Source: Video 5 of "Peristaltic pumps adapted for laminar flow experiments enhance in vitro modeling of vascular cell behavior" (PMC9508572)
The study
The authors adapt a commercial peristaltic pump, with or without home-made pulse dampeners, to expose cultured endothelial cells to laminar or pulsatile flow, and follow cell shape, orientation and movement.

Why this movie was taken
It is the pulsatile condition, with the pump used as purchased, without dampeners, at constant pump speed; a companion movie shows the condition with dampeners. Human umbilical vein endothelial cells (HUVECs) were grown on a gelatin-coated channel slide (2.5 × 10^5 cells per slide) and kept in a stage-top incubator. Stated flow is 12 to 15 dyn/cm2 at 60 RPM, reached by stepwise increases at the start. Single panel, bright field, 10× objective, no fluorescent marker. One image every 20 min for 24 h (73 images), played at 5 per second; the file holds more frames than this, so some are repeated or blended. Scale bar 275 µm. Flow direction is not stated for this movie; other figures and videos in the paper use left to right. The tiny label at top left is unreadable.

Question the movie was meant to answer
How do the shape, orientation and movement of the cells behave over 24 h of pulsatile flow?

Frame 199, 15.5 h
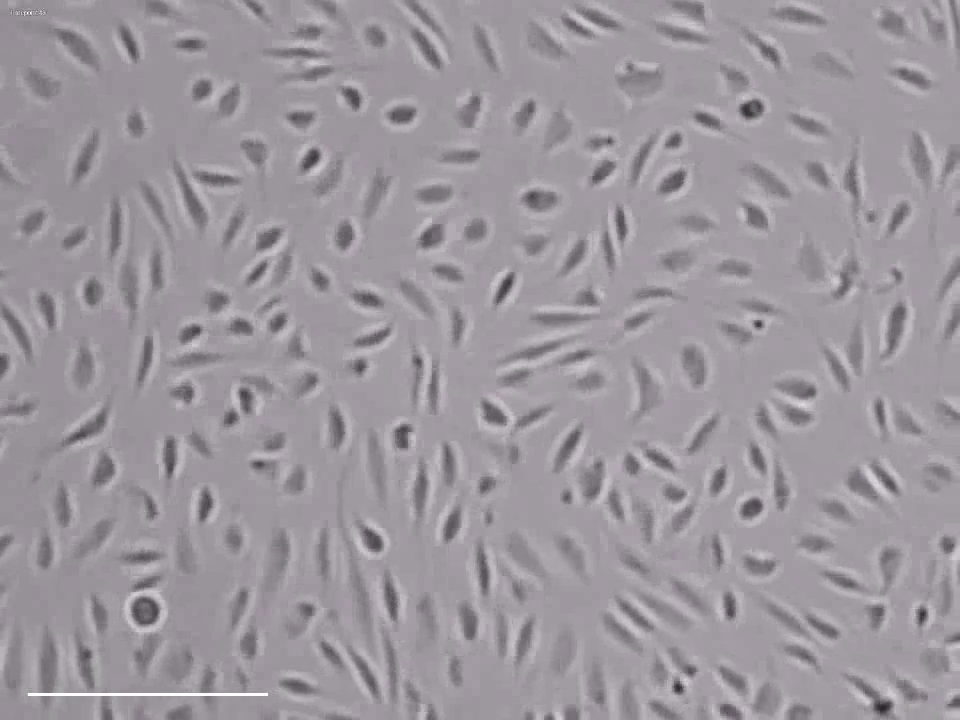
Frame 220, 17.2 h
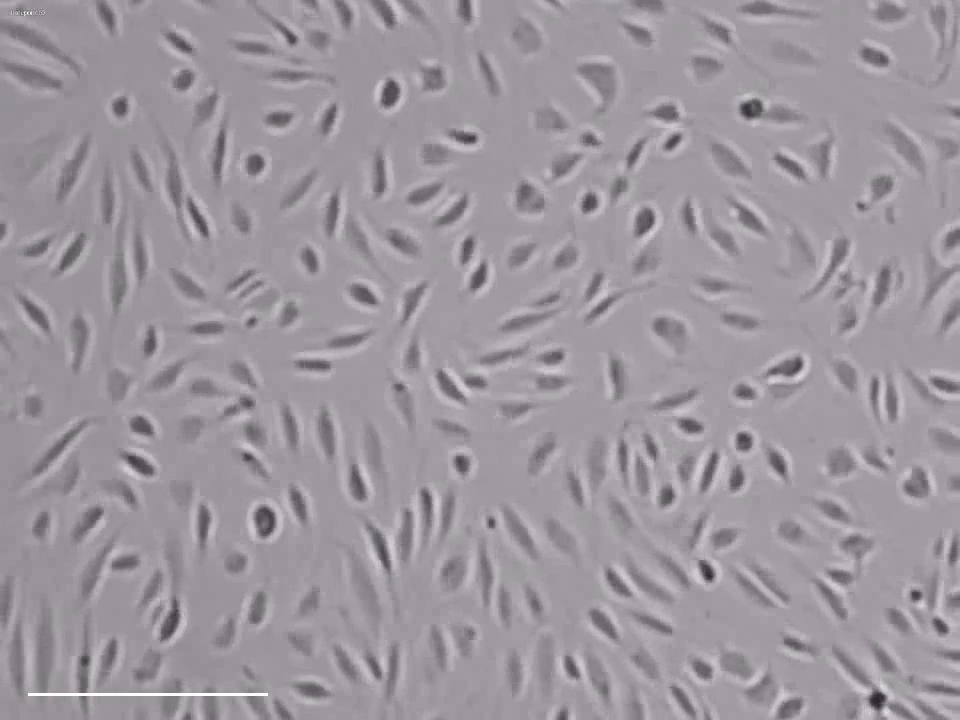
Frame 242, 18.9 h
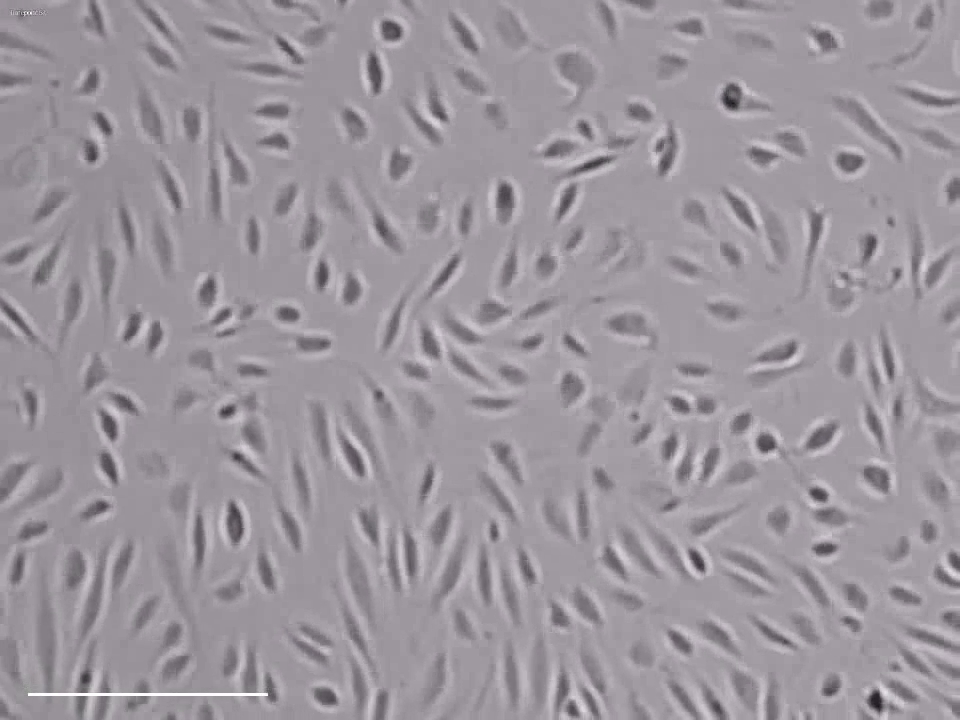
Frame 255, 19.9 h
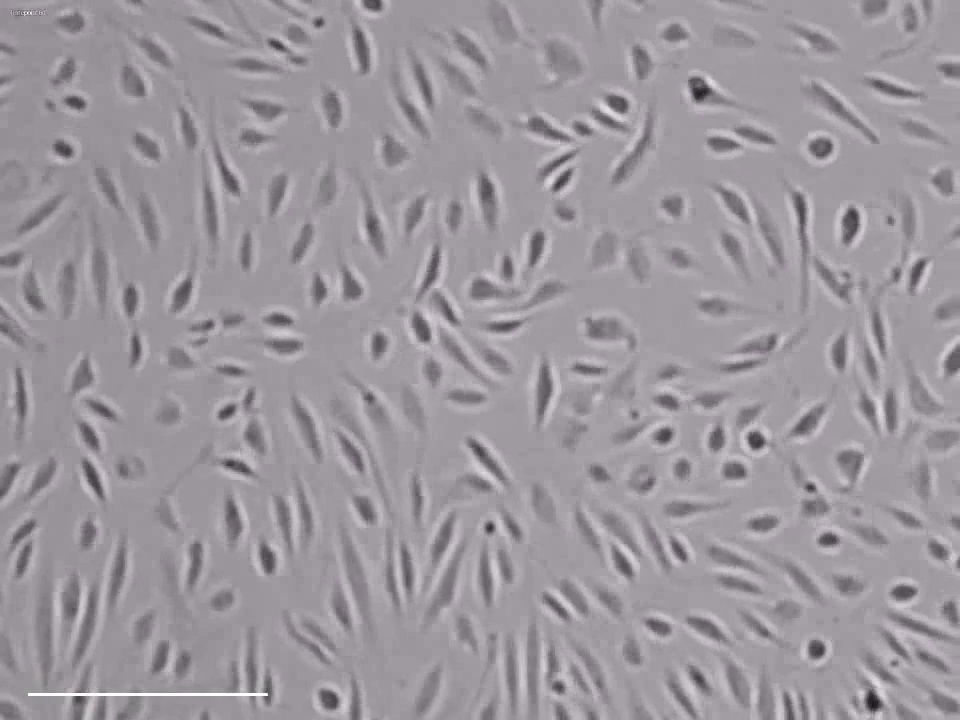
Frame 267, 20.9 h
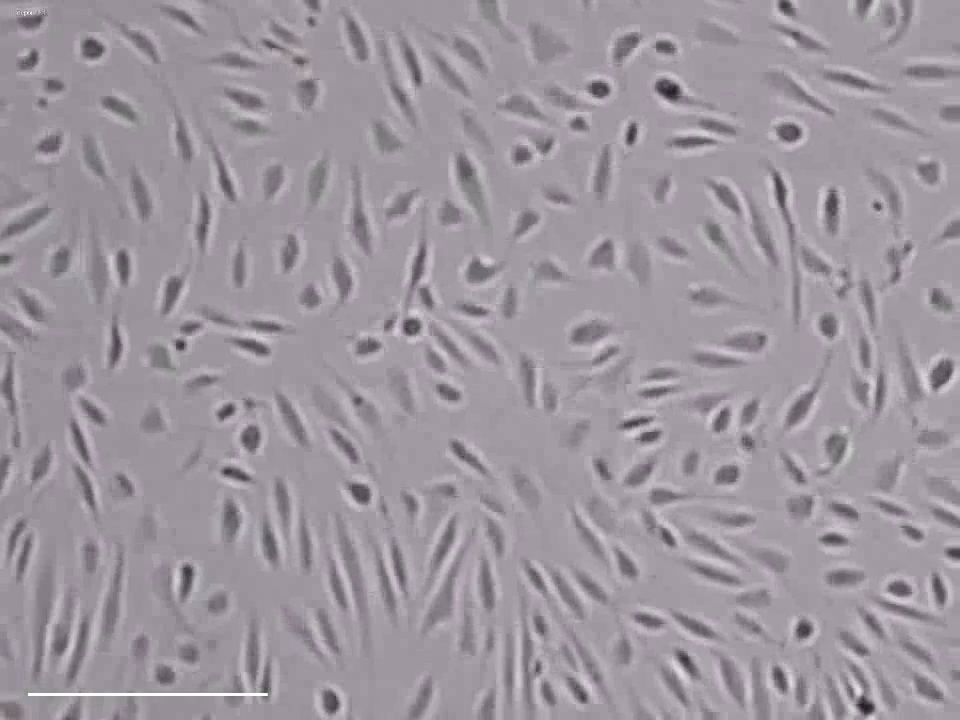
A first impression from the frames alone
Late common axis lies well across the left-right line. Seen: from about 15 h a weak shared axis appears and strengthens, ending tilted from upper left to lower right at about 60 degrees from left-right, with order about 0.48. Established: HUVECs under sustained laminar shear usually align with flow, though transverse axes are reported with VEGF-A under high shear. Inference: pulses, medium VEGF, crowding or a locally skewed shear could select an oblique axis. An oblique angle, rather than exactly along or across, is not explained by either simple rule.

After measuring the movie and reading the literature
Vessel cells line up slantwise under pulsed flow
In the one field filmed, a sheet of human vein cells under a day of pulsing flow slowly gained a shared slant (187 of 250 elongated cells leaned the same way), but the slant is a fan, upright at lower left and tilted at right, and nothing shows that it would repeat.

What cannot be settled comes first: there is one pulsatile 24-hour field, no recorded flow direction for that slide and no fixed mark. What follows describes that field, not HUVECs in general, and the cause of the tilt is untested.

Endothelial cells usually lie along steady flow; with this undampened pump they are reported to end up across it. The first reader saw a late axis that was neither. It is there. Shape fitting shows no shared orientation until about 14 h, then order climbs to 0.45 at 121 degrees, 60 degrees from the left-right line; a gradient measure gives 124. At the end 187 of 250 elongated cells lean upper left to lower right. The laminar companion, measured identically, ends at 1 degree, order 0.81.

A single angle misleads, though. Along the bottom, the axis fans from 89 degrees at left to 131 at right, so part of the sheet is exactly across. Resampling blocks excludes 90 for the mean, but a random patchwork with long correlation reaches this order in 16-29% of draws. Order was still rising when filming stopped.

Flow probably runs left-right: streaks in the short pulsatile movie lie within 0.2 degrees of horizontal, on another slide. In the last nine hours 231 of 256 tracked cells move left, most also up. Cells lie along their own path more than a shifted-field null allows (0.35 against 0.07), even after removing mean drift. Yet only 6 of 12 blocks have axis near motion, against 12 of 12 under laminar flow, and mean axis and mean motion differ by about 30 degrees. Agreement was also present early, before any common axis. Migration may contribute; it does not explain the whole pattern. Stage drift is not excluded. The pump's brief backflow and VEGF in the medium are possible causes of the across-flow preference, but neither picks a side.

My reading is an unfinished across-flow alignment in which one mirror tilt dominates this field, about 55%; a chance patch is the main rival, about 25%.

The paper reports the perpendicular alignment, and Fig 3B appears to crop this movie with the fan visible. Its pool of eight images peaks at 90 and leans the opposite way. Unless its sign is flipped, the tilt does not repeat, which is what the first reader said would refute a rule. The nearest known case is aortic layers under steady shear, where tilted domains compete and the winner differs between repeats. What is left as new is modest: one tilted, fanned field around an across-flow axis. Many fields with recorded flow direction would show whether tilts average to 90.

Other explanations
1. Local patch from crowding and domain growth, with no flow preference: 25%. For: only one field; the random-field null gives this R in 16-29% of draws at xi 180-240 px. Against: no long-range correlation for 12 h; the paper's pool of 8 images peaks near 90.
2. Local shear oblique, or slide/camera askew: 10%. For: shear in this field was not measured. Against, but from other slides: 518 streak detections in pulsatile Video 3 at 0.2 deg, R 0.99; laminar cells at 1 deg. A rigid skew cannot alone give the 89-131 fan.
3. A genuine preferred oblique angle (pulse- or chirality-set): 7%. For: 90 lies outside the block-bootstrap interval. Against: the pooled plot as printed leans the other way; no net signed rotation in tracked cells (0.82, 0.88, -0.18 deg/h; sem 0.46-0.62; n 224, 178, 218).
4. VEGF: could underlie the across-flow preference, hence not exclusive with the main reading, but does not by itself give a tilt. Medium has 20% serum and growth supplement; VEGF dose not stated in passages read. Untested.
5. Brief backflow: the undampened pump reverses to about -5 mL/min in each pulse (Fig 2B-C), so the stimulus is partly oscillatory. This is a plausible cause of weak across-flow order, but reversal along the same line does not choose a side. Untested.
6. Measurement artefact: 3%; two methods agree and the laminar movie reads correctly.

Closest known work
Nearest for the across-flow finding: PMC9508572 (source, read), same movie; tilt not discussed.
Nearest for the tilt: PMC12518141 (opened, passages read): human aortic endothelial layers ordering along steady shear pass through domains tilted to either side of the preferred axis; one domain tends to dominate, differing between repeats, modelled by a secondary active torque. Same: one mirror tilt dominating. Differs: preferred axis is along flow, aortic cells, steady shear.
PMC9165505 (opened, passages read): along flow at 1.4 Pa, perpendicular at 8 Pa, upstream polarity in both; angles folded to 0-90, so left and right tilts are merged.
PMC7960671 (opened, passages read): HUVECs on gelatin, peristaltic pump, 20 dyn/cm2, 24 h; perpendicular with 0.5 ng/ml VEGF-A, aligned without; two-class scoring, tilt not separated in passages read.
PMC7005002 (abstract only): lymphatic cells perpendicular at the shear maximum.
Left as new: only a description of one tilted, fanned field of HUVECs around an across-flow axis, with its late onset and its partial match to cell motion. My 7 searches found no reproducible oblique axis in endothelium under pulsatile flow; searches covered open titles and abstracts only.

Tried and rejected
Motion as the sole setter of the axis: not supported, 6 of 12 blocks within 22.5 deg against 12 of 12 in laminar flow.
Coherent rotation of individual cells: lower-half axis goes from about 69 deg (12 h) to 117 deg, yet signed within-track rotation is indistinguishable from zero.
Rigid image skew: cannot give the fan; made unlikely by horizontal streaks in another slide.
Flipped sign in the paper's plot: undecided.
Debris as stage marker: moves and changes shape, so undecided.
Chance domain: rejected only if correlation length is about 120 px or less.
My first shuffle null ignored spatial correlation; replaced by a shifted-field null, with the same verdict for this movie. In the laminar movie's first window the raw agreement does not pass it (p 0.058).

